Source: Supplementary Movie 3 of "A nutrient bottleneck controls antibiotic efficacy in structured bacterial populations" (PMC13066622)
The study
The authors immobilise stationary-phase E. coli in a transparent granular hydrogel, let nutrient and antibiotic diffuse in from a neighbouring cell-free hydrogel reservoir, and image the cells by confocal microscopy at 37 °C.

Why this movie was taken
It is one of a set in which antibiotic dose, glucose and cell concentration are varied. Here cells start at 10^8 CFU/mL; the reservoir, on the left, starts with 256 µg/mL fosfomycin (over ten times the minimum inhibitory concentration in liquid culture) and 0.22 mM glucose. A companion movie uses 2048 µg/mL with the same glucose and cell concentration. Green is GFP, made constitutively by the cells and reporting live cells with intact membranes; magenta is propidium iodide, a dead-cell indicator. The three stacked panels are three biological replicates. Each image is stitched from several fields of view. Printed clock 0.5 to 24.5 h, 49 frames, about 0.5 h apart. Scale bar 1 mm.

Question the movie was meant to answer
At this fosfomycin dose, do cells die, and if so where, when and how does the pattern compare with the higher dose?

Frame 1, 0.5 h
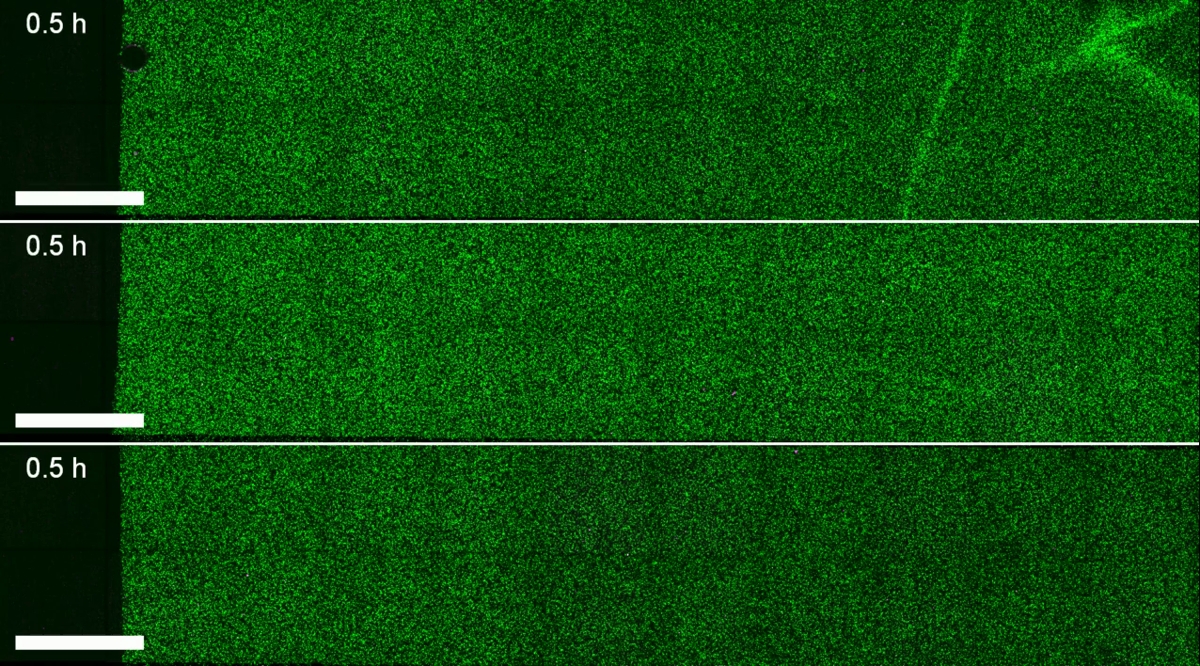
Stationary-phase *E. coli* sit fixed in the granular hydrogel, so their fate depends on what diffuses to them from the cell-free reservoir. Glucose moves in but is eaten on the way, so cells near the interface can feed first and may starve those deeper in. Fosfomycin follows the same path. From other work, it enters through the GlpT and UhpT transporters and inactivates MurA, the first committed enzyme of peptidoglycan synthesis. A cell that is enlarging and cutting its wall without new precursors tends to lyse, whereas a starved, non-growing cell is largely spared. The experiment therefore probes where drug and nutrient-driven growth coincide, and whether this lower dose still kills there.

At 0.5 h the population is almost entirely intact: GFP fills all three replicates from the interface through more than 8 mm of gel, with only rare propidium iodide specks and no band of death beside the reservoir. Small molecules need roughly tens of minutes to cross the first millimetre and many hours to cross the rest, so only cells near the edge have probably met much drug or glucose. The brighter GFP streaks deep in the first replicate are probably cells concentrated along seams in the gel packing, not a response to treatment.

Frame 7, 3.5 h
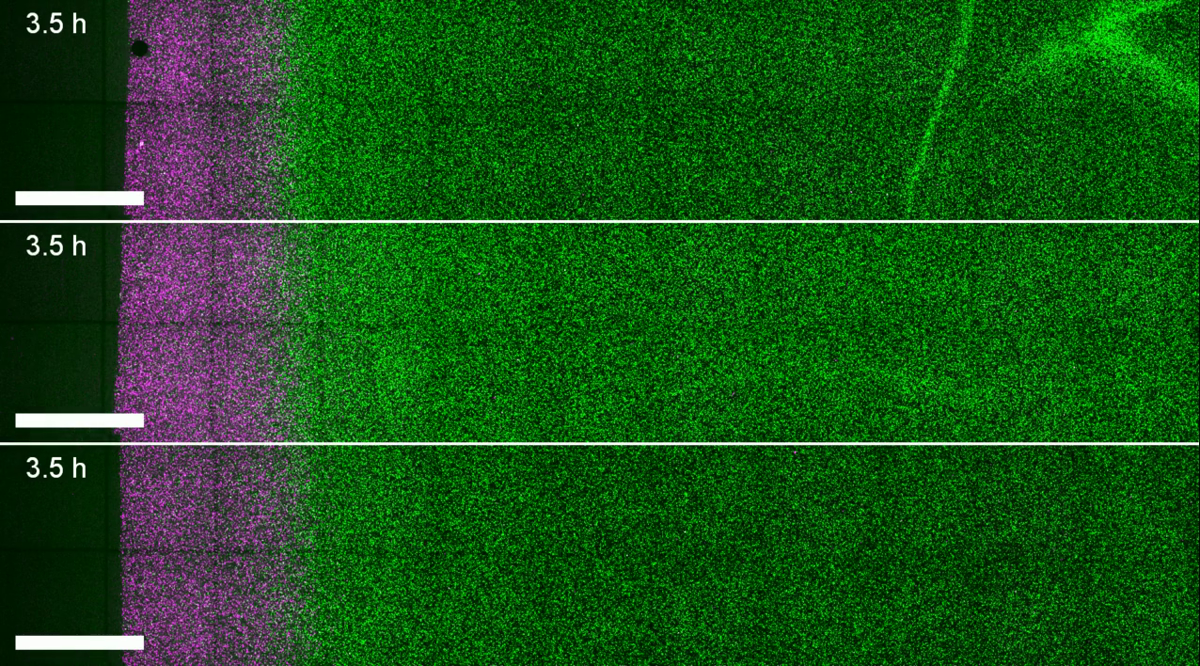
The cells nearest the reservoir are dying, first as a broad zone and then as a front that spreads inward. Scattered propidium iodide-positive cells appear at the interface around 1.5 h. By 2 h they are mixed with GFP-positive neighbours through most of the first millimetre almost at once, most sparsely in the third replicate. By 3.5 h most cells in the first 1.2-1.3 mm have stained, but GFP is largely lost only in the first millimetre or so: staining leads GFP loss by roughly 0.4 h. As they die, GFP-channel haze rises in the cell-free reservoir, so lysed cells are probably releasing GFP.

The delay probably reflects stationary cells first taking up glucose and resuming wall growth, then failing once MurA is blocked. The graded edge suggests that cells farther in started later. By now free diffusion should have carried inhibitory fosfomycin well beyond this edge, so glucose supply, more than drug arrival, probably limits death. A companion population given eight times the dose without glucose shows no such zone, which supports this. Brighter GFP just ahead of the front may mark fed cells that are growing or making more GFP but have not yet ruptured. Deeper cells remain intact, consistent with starvation protecting them.

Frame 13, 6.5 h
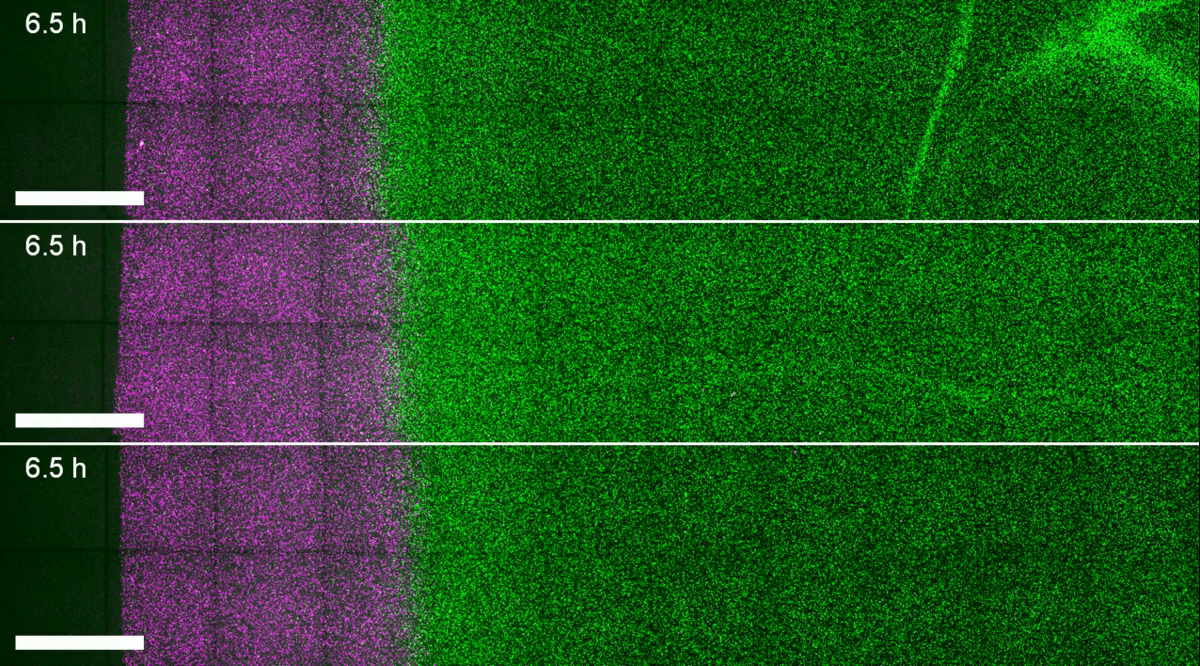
The death front keeps moving inward, probably because dead cells stop eating glucose and let it pass to the next live layer. The edge of the propidium iodide-positive zone advances from about 1.3-1.4 mm to 2.0-2.3 mm from the interface, fairly steadily at about 0.3 mm/h, slower than the first millimetre. All three replicates agree, the first lagging slightly.

The mixed edge narrows in space, but a given layer still takes roughly 1.2-1.5 h to go from first to nearly complete staining, much as nearer the interface. Neighbours are therefore no more in step; a slower front simply packs the same spread of death times into a thinner strip. A band of GFP about 1.4 times its starting brightness travels just ahead, strengthening the idea that these are newly fed cells making GFP and cell mass before their walls fail. Pale specks at the edge may be cells taking up propidium iodide before losing all GFP.

Behind the front, no GFP-positive regrowth is visible. Far ahead, cells stay intact, as expected if starvation protects them. Slowing alone cannot separate glucose from drug limitation, since both must diffuse farther; the moving bright band favours glucose.

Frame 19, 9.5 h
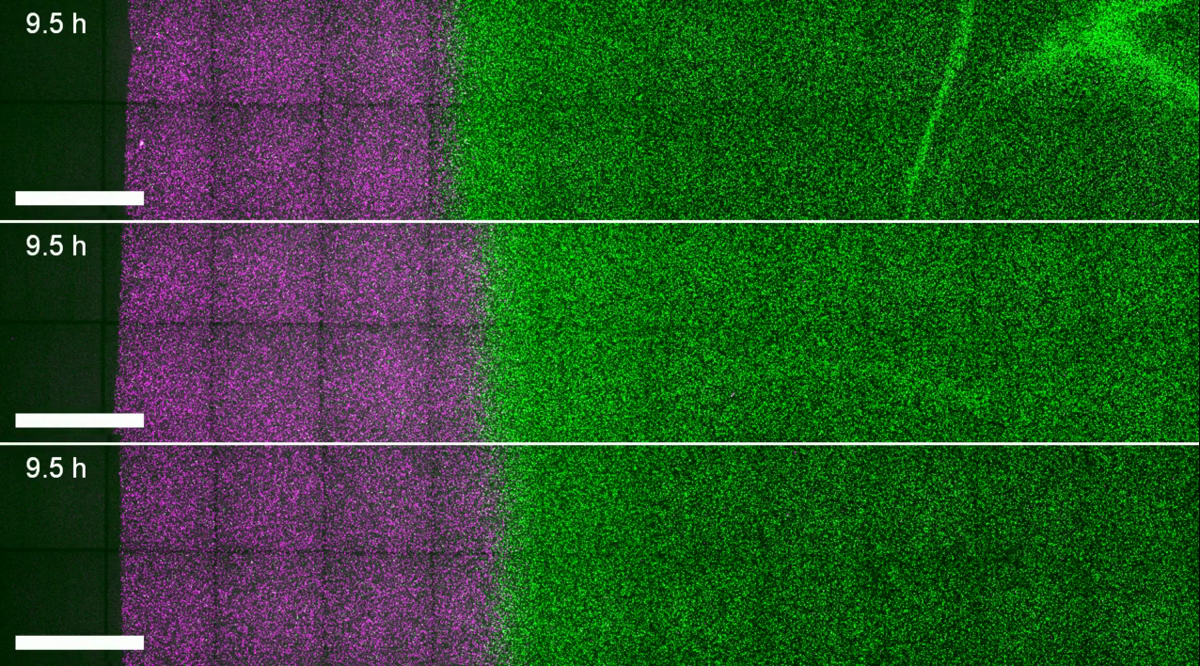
The death front keeps advancing layer by layer but slows, as expected when each new layer waits for solute crossing a lengthening stretch of dead-cell gel. The propidium iodide-positive zone grows from about 2.0-2.3 mm to 2.6-3.0 mm from the interface, roughly 0.2 mm/h with no pauses or jumps. Its depth rises roughly as the square root of time since death began, a diffusion-like pattern. Depletion of the finite glucose reservoir could add to the slowing.

The mixed edge stays narrow, with pale cells suggesting propidium iodide entry before GFP is fully lost. The brighter GFP zone moves with the edge and holds or gains brightness, now about 1.4-1.6 times the starting level just ahead of it, but does not broaden consistently across replicates. More GFP before death fits slower, longer feeding at this depth; drug-stressed cells could also brighten. The first replicate's lag has widened to about 0.4 mm, in proportion to depth, possibly from greater glucose uptake or slower diffusion there.

No GFP-positive regrowth appears behind the front, so this dose still prevents visible recovery, while deeper cells remain intact.

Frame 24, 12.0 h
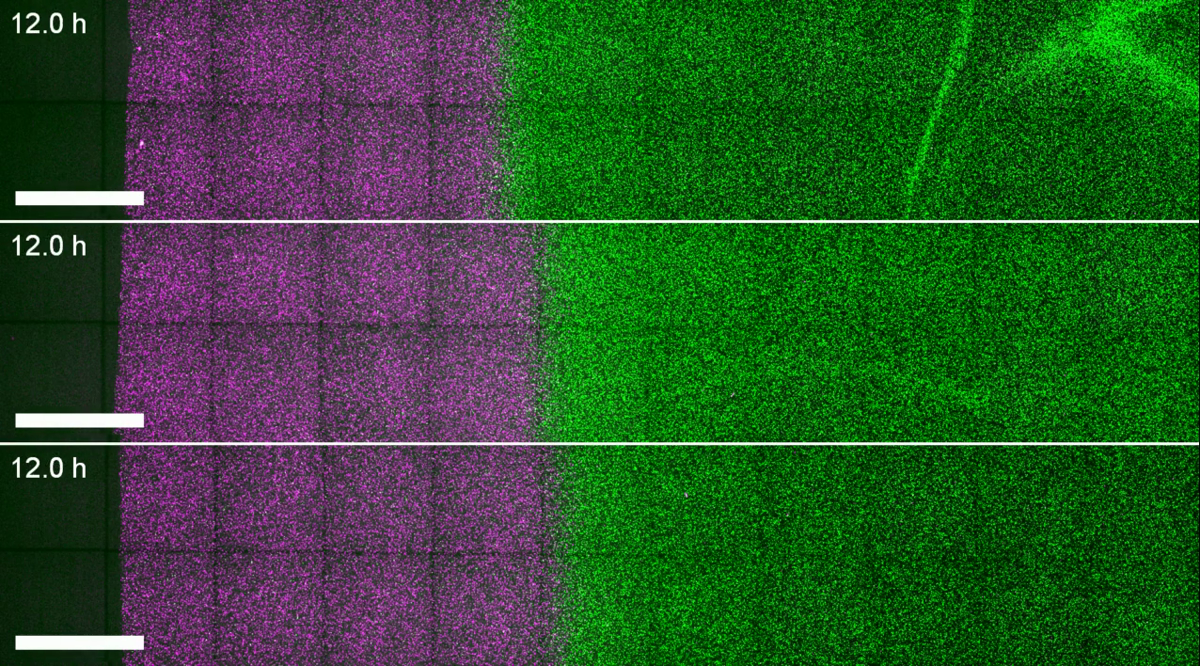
The death front is still moving inward, and its pace still looks limited by diffusion. The propidium iodide-positive zone deepens from about 2.6-3.0 mm to 3.0-3.5 mm, roughly 0.17-0.18 mm/h, close to what the earlier square-root trend predicts. The front shows no extra slowing, so neither glucose exhaustion nor drug dilution is yet visibly limiting it. The first replicate still trails by about 0.4-0.5 mm.

The GFP-bright zone extends roughly a millimetre ahead and travels with the edge, so probably each layer is fed, brightens, then ruptures. Pale, doubly labelled cells still mark the boundary; the dim strip at the edge in the lower replicates falls on a stitching seam and needs no biological cause.

Cells beyond about 5 mm remain intact. By 12 h, freely diffusing fosfomycin should probably exceed the inhibitory concentration there, which strengthens starvation tolerance as the explanation, although local drug was not measured. No GFP-positive regrowth is visible behind the front.

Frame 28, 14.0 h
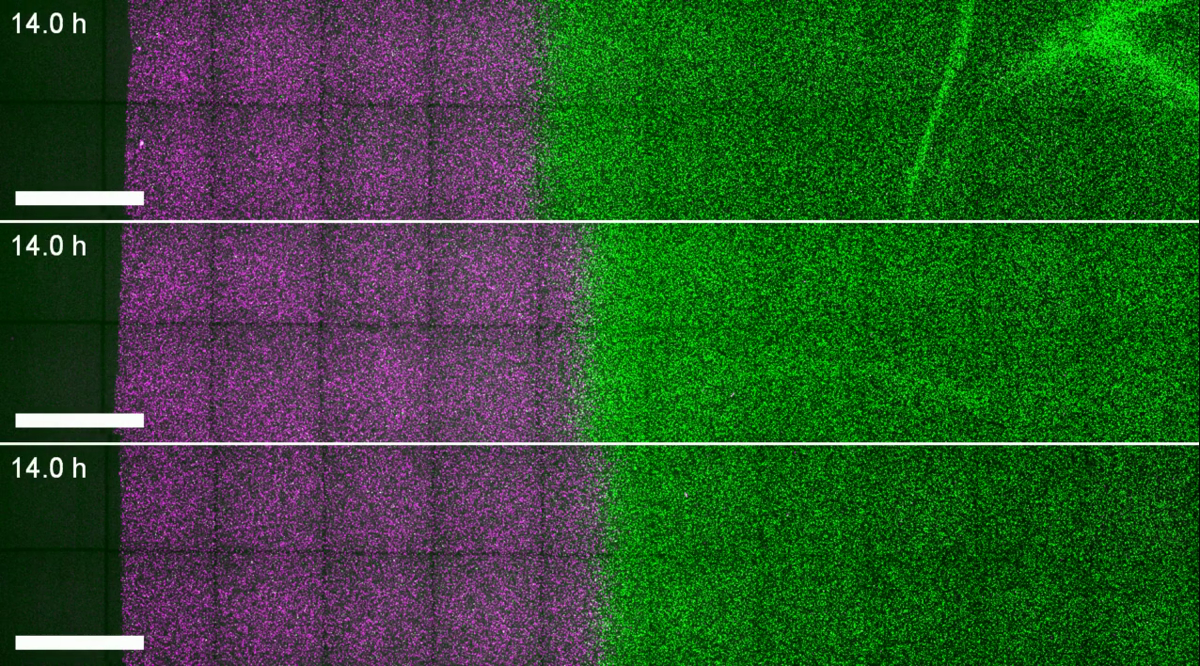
The front is still killing the next fed layer, and its pace still fits diffusion-limited supply. The propidium iodide-positive zone deepens from about 3.0-3.5 mm to 3.3-3.8 mm in 2 h, roughly 0.14-0.18 mm/h. This keeps up with the square-root trend or slightly exceeds it, so glucose exhaustion is not yet stopping the process. As a guess, nutrients leaking from lysed cells could supplement the glucose and help sustain the front.

Doubly labelled cells advance with the boundary and then give way to propidium iodide-positive cells, supporting membrane failure before complete GFP loss. The narrow edge suggests that a small difference in local supply still separates survival from lysis. GFP-bright cells remain ahead of it. The third replicate's band looks less distinct only because GFP there started dimmer: relative to their own start, its cells have brightened most, to about 1.75 times.

The first replicate still trails by about 0.5 mm. Deep cells remain intact, and no GFP-positive recovery appears behind the front.

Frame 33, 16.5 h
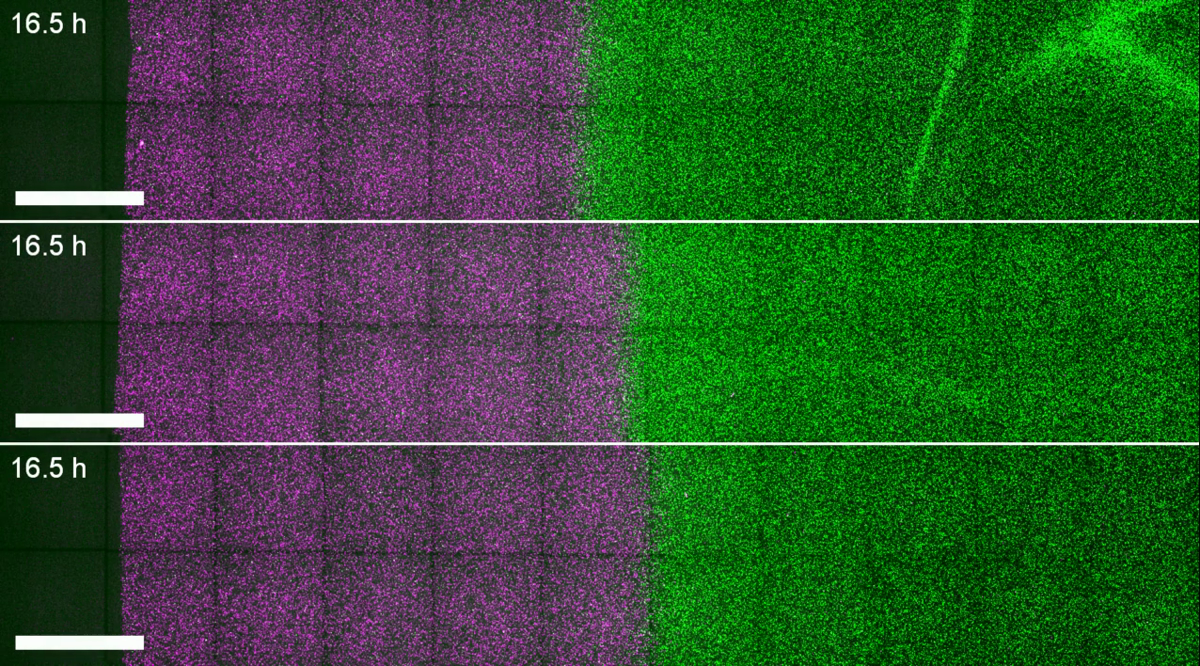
The front keeps killing the next fed layer at the pace expected if supply depends on diffusion through the lengthening dead zone. The propidium iodide-positive zone deepens from about 3.3-3.8 mm to 3.7-4.2 mm, roughly 0.14-0.15 mm/h without pauses, so the earlier square-root trend holds. Neither glucose exhaustion nor loss of drug potency has visibly stalled it.

The nearest part of the band that held GFP-bright cells at 14 h is now propidium iodide-positive, so those bright cells were not outgrowing the drug. The mixed edge is about 0.2-0.3 mm wide, and a layer at this depth takes about 2 h to go from its first deaths to nearly complete killing, against 1-1.3 h beside the reservoir. Glucose probably rises more gently this deep, so neighbours differ more in when they resume growth, or fed cells take longer to fail.

The first replicate's lag is about 0.5 mm and its front stays at 86-88% of the third's depth. A constant ratio points to a lasting difference, perhaps greater glucose uptake or slower transport. Deep cells remain intact and no recovery appears behind the front.

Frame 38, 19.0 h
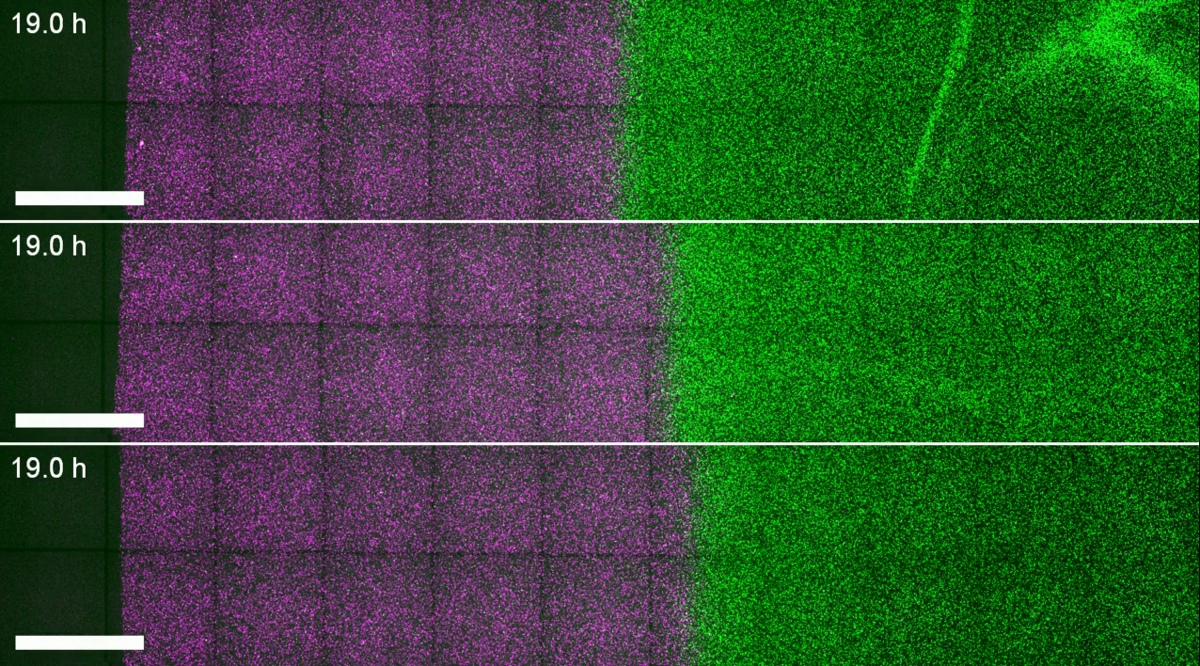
The death front is still feeding and then killing one layer of cells at a time. The propidium iodide-positive zone deepens from about 3.7-4.2 mm to 4.0-4.55 mm in 2.5 h, roughly 0.12-0.14 mm/h without pauses, close to what the square-root trend predicts. This is how a front would move if each layer had to consume a set amount of glucose before rupturing, although drug diffusing to a threshold concentration could follow the same law.

GFP-bright cells still lead the front, and doubly labelled cells keep appearing at its edge, so the sequence from fed to leaky to dead is unchanged at this depth.

The first replicate's front stays at about 87% of the third's depth, as it has since roughly 5 h, so the absolute gap keeps growing and is now near 0.6 mm. That again fits a lasting difference between the gels. Deeper cells remain intact, and no recovery is visible behind the front.

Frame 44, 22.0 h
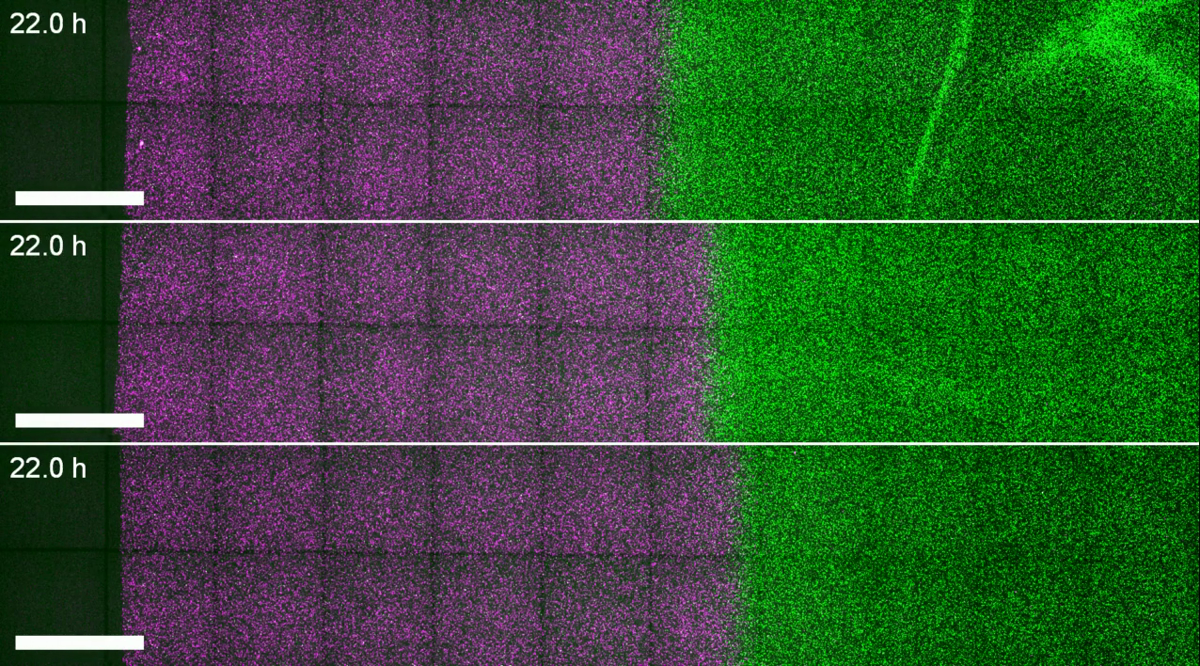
The death front keeps working inward one fed layer at a time, and its slowing still matches a supply line that lengthens as cells die. The propidium iodide-positive zone deepens from about 4.0-4.55 mm to 4.3-4.9 mm in 3 h. That is roughly 0.11-0.12 mm/h without pauses, and close to what the square-root trend predicts.

A drug-threshold explanation looks unlikely. If fosfomycin diffuses freely, it should be roughly a quarter to a third of the starting dose at the edge, still more than twice the inhibitory level, with similar levels just beyond, where cells remain GFP-positive. The cells' growth state, set by glucose, more plausibly decides who dies. The companion movie at 2048 µg/mL agrees: at this time its fronts average the same depth, about 4.7 mm, although its replicates scatter more widely (4.1-5.7 mm). An eightfold higher dose would be expected to push a drug-threshold front clearly farther.

Pale, doubly labelled cells still mark the edge, with brighter GFP ahead. The first replicate stays at about 87% of the third's depth, favouring a lasting difference. No recovery is visible behind the front.

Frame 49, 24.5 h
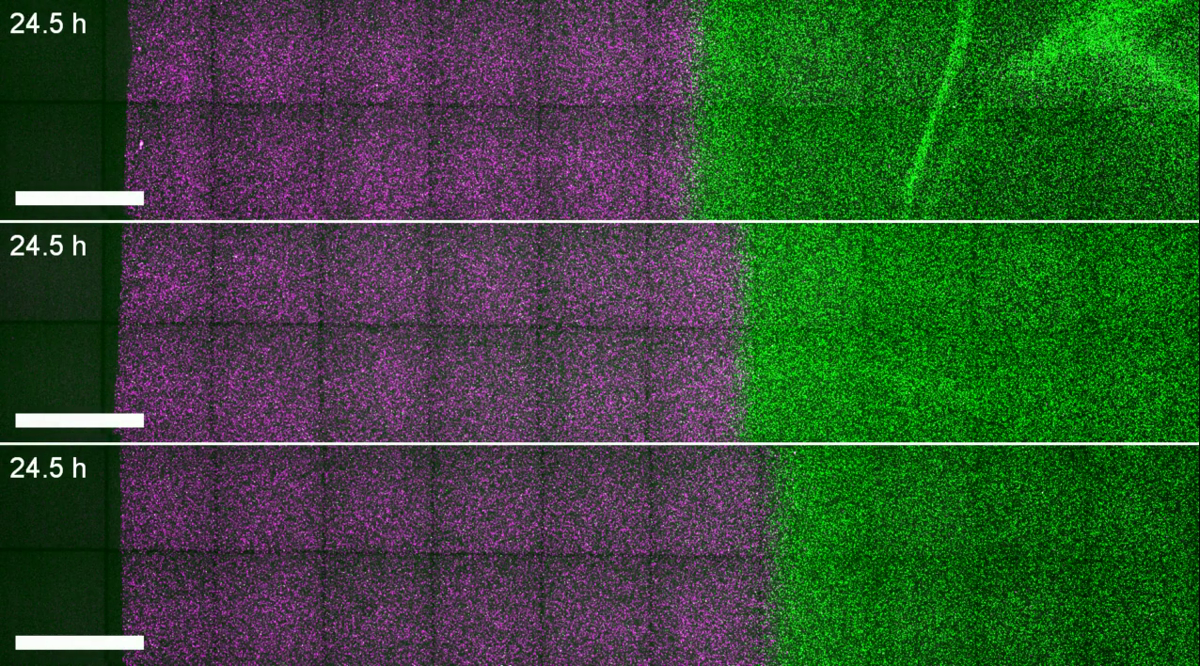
The death front is still killing each newly fed layer when the movie ends, so neither drug nor glucose has visibly run out. The propidium iodide-positive zone deepens from about 4.3-4.9 mm to 4.6-5.2 mm in 2.5 h, roughly 0.1 mm/h, still close to the square-root trend. Doubly labelled cells keep marking the boundary, and the first replicate stays at about 87-88% of the third's depth.

At this dose, then, cells die from the reservoir inward, starting within about 2 h, with no visible GFP-positive recovery behind the front over the next day. Cells beyond it remain intact, though GFP cannot show that they would regrow. Starvation tolerance remains the likelier reason. From other work, glucose lowers expression of the fosfomycin transporters (PMC5352689, in anaerobic enterohaemorrhagic *E. coli*), so starved cells need not be spared by low uptake, but uptake was not measured here.

The companion front at 2048 µg/mL ends at a mean of 4.9 mm, the same as here, and without glucose that higher dose kills almost no cells in the same time. Dose is therefore not visibly limiting in this range; glucose is.

